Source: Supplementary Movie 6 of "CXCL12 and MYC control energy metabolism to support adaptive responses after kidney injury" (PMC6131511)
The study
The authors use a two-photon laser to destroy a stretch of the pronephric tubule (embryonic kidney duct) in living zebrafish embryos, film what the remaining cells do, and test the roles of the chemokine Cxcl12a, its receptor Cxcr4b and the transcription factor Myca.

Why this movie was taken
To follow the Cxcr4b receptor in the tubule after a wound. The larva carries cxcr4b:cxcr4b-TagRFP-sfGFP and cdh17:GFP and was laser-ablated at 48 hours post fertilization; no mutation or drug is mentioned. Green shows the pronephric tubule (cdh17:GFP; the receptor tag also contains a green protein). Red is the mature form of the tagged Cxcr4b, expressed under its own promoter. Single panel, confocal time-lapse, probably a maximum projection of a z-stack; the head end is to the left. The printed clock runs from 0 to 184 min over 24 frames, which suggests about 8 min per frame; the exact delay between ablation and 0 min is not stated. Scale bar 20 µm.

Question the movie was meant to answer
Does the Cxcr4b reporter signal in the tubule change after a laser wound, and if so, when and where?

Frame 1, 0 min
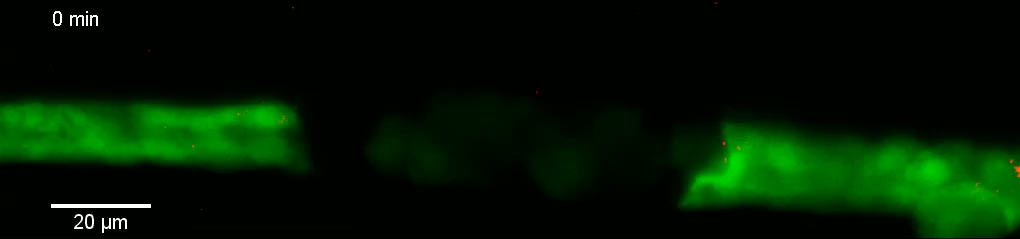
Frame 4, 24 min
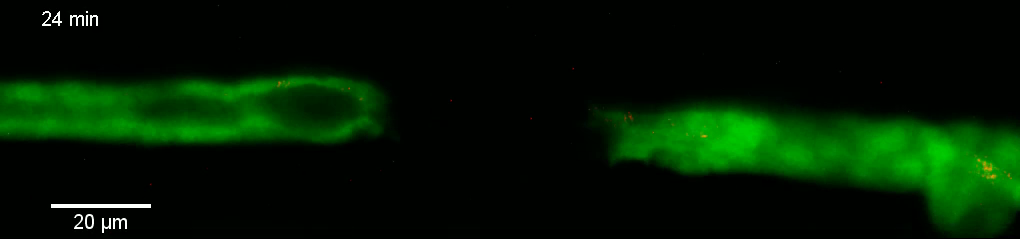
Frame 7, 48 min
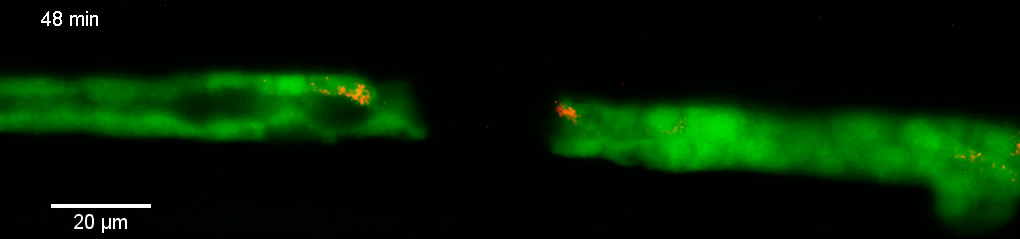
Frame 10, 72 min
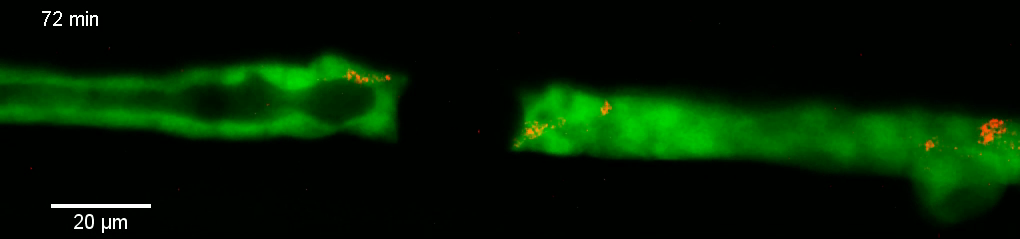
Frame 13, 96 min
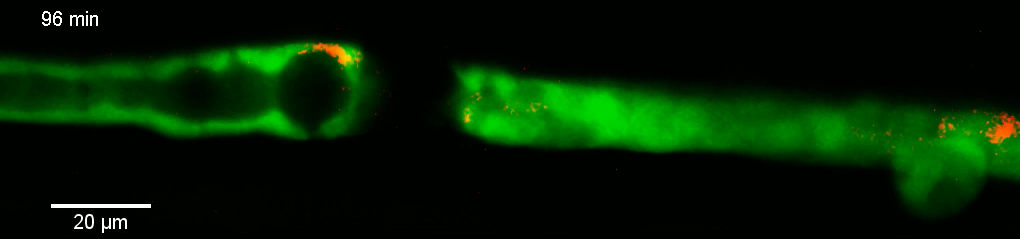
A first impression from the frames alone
The most advanced anterior cells are nearly free of mature receptor, which sits in the cells just behind them. From 40 to 72 min a GFP-positive cap projects beyond the end lumen with only isolated puncta, while dense receptor lies several micrometres behind; at 48 min the receptor cluster ends abruptly, as if at a cell boundary. This differs from the simple expectation that leading cells carry the most receptor. Ligand-driven turnover in cap cells could prevent TagRFP from maturing there (established for timer reporters in principle, inference here), so low mature signal need not mean low receptor. Alternatively, follower cells are the ones that switch the receptor on.

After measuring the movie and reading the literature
Receptor patch briefly sits behind anterior wound tip
In one of the two wound stumps of a single zebrafish embryo, for about half an hour the front few micrometres showed almost no red receptor signal while one patch just behind was bright, but other wall behind the tip was equally dark and the opposite stump showed the reverse, so no leader-follower rule is shown.

What could not be tested comes first: no membrane marker assigns the patch to a cell, no clean green channel gives receptor age, no ligand mutant was filmed with this reporter, and there is one embryo. The cause is untested.

What is seen is real but narrow: 1 of 2 stumps, 4 of 5 claimed frames. After the laser wound the anterior stump pushes a dim, pointed GFP-positive cap into the gap. From 40 to 64 min 0-0.4% of its front 8 µm carries red, against 10-29% of the upper wall 8-20 µm back. The difference holds in 12 of 12 settings of threshold and depth in each frame. At 48 min red falls to zero while green keeps about 40%, so thin tissue is not enough. At 72 min the claim fails.

The comparison of leaders with followers came out against the finding. The lower wall behind the cap is as dark as the cap in 17 of 17 frames. The posterior stump's front 8 µm is richer than the tissue behind in 5 of 5 frames, although weakly at 40 min. One dorsal patch carries the whole claim. Against my own reading, the front 4-6 µm is dark again at 80 min and nearly so at 136 min, and the posterior order is not constant at other times.

The 8-11 µm gap is about one cell diameter, and leading cells in this wound extend protrusions (pointed ends in Movies 1 and 2). The cap may be a protrusion of the cell that holds the patch, or a separate receptor-low cell. A Cxcr4b-positive cell over the tube remains possible, since GFP-negative red clusters occur nearby.

Turnover deserves respect. Before injury the receptor timer is dark in a duct that its membrane version labels throughout, and the same timer reads a turnover gradient in the lateral-line primordium. But that would darken wall in general, as seen in the lower wall, and does not single out the cap. The display floor appears clipped, and TagRFP needs about 100 min to mature, so early red cannot say which cell has just switched the gene on (inference).

The paper reports receptor at the leading ends; Fig. 5a starts after this window and the text makes no cap/follower distinction. What is left as new is a description in one stump, most likely patchiness plus protrusion. Several embryos with a membrane label and without cdh17:GFP would settle it.

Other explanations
(a) Fast turnover keeps the tag from maturing in cap cells, about 15%. For: in the uninjured duct the receptor timer is undetectable while the non-responding membrane version labels the whole duct (Supplementary Fig. 6a-f), so a dark cell need not be a non-expressing cell; in the lateral-line primordium the same timer reads a turnover gradient, with TagRFP maturing in about 100 min. Against: this would account for dark wall everywhere, not specially the cap (lower wall dark in 17 of 17 frames), and the posterior tip, also leading, is bright. 
(b) Follower cells switch the receptor on, about 8%. For: patch behind a sharp edge. Against: lower-wall followers empty; posterior stump reversed; bright red at 40-48 min probably reports earlier synthesis in part (inference from maturation time; ablation delay unknown). 
(c) The patch is a Cxcr4b-positive non-tubule cell over the tube, about 15%. For: GFP-negative red clusters lie near the stumps in frames 17-19 (local green 3-4); bright cxcr4b-positive cells lie outside the tubule in Movie 4; cxcr4b is expressed at fin wounds and affects neutrophil retention. Against: local green is brighter at the patch (130 v 77 at 48 min) and the patch persists on the wall; but the receptor's own sfGFP could add some green, so this is weak evidence. 
(d) Focus or projection artefact, about 5%: pixel counts fluctuate, but the offset holds in 4 consecutive frames at all 12 settings.
Remaining 2%: other.

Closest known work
Nearest: PMC6131511 (opened): same recording, receptor at the leading ends; the transient empty anterior cap is not described. 
Nearest for mechanism: PMC4725204 TimerQuant (opened): same receptor timer with a turnover gradient across the lateral-line primordium. Same: mature tag can be low where turnover is fast. Differs: ratio images of many unwounded embryos, no kidney; here only red is usable. 
PMC9455417 (opened): same wound, leading cells with lamellipodia; no receptor localisation. 
PMC9322613 (opened): same wound model; no match for cxcr4b or leading cell. 
PMC6684839 (opened): cxcr4b at a fin wound; bears on rival c. 
PMC1847803 (abstract only): cxcr4b down-regulated in trailing primordium cells, opposite to a follower-high rule. 
Left as new: only the description of a dark front in 1 of 2 stumps of 1 embryo.

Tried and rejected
Thickness as the cause of missing red: rejected, red goes to 0 while green keeps about 40%. Threshold or cap-depth choice as the cause: rejected for 40-64 min, 12 of 12 settings agree in each frame; not for 72 min. A general follower-high rule: came out against, from the lower wall and the posterior stump. A gap confined to 40-64 min: weakened, it recurs at 80 and 136 min in the front 4-6 µm. Movie 7 as a replicate: rejected, same recording. Movie 4 as a control: nuclear reporter, uninjured. Drift-corrected patch motion: abandoned, matching hit search limits. Searches on leader/follower Cxcr4 and pronephros leukocytes gave no direct match.

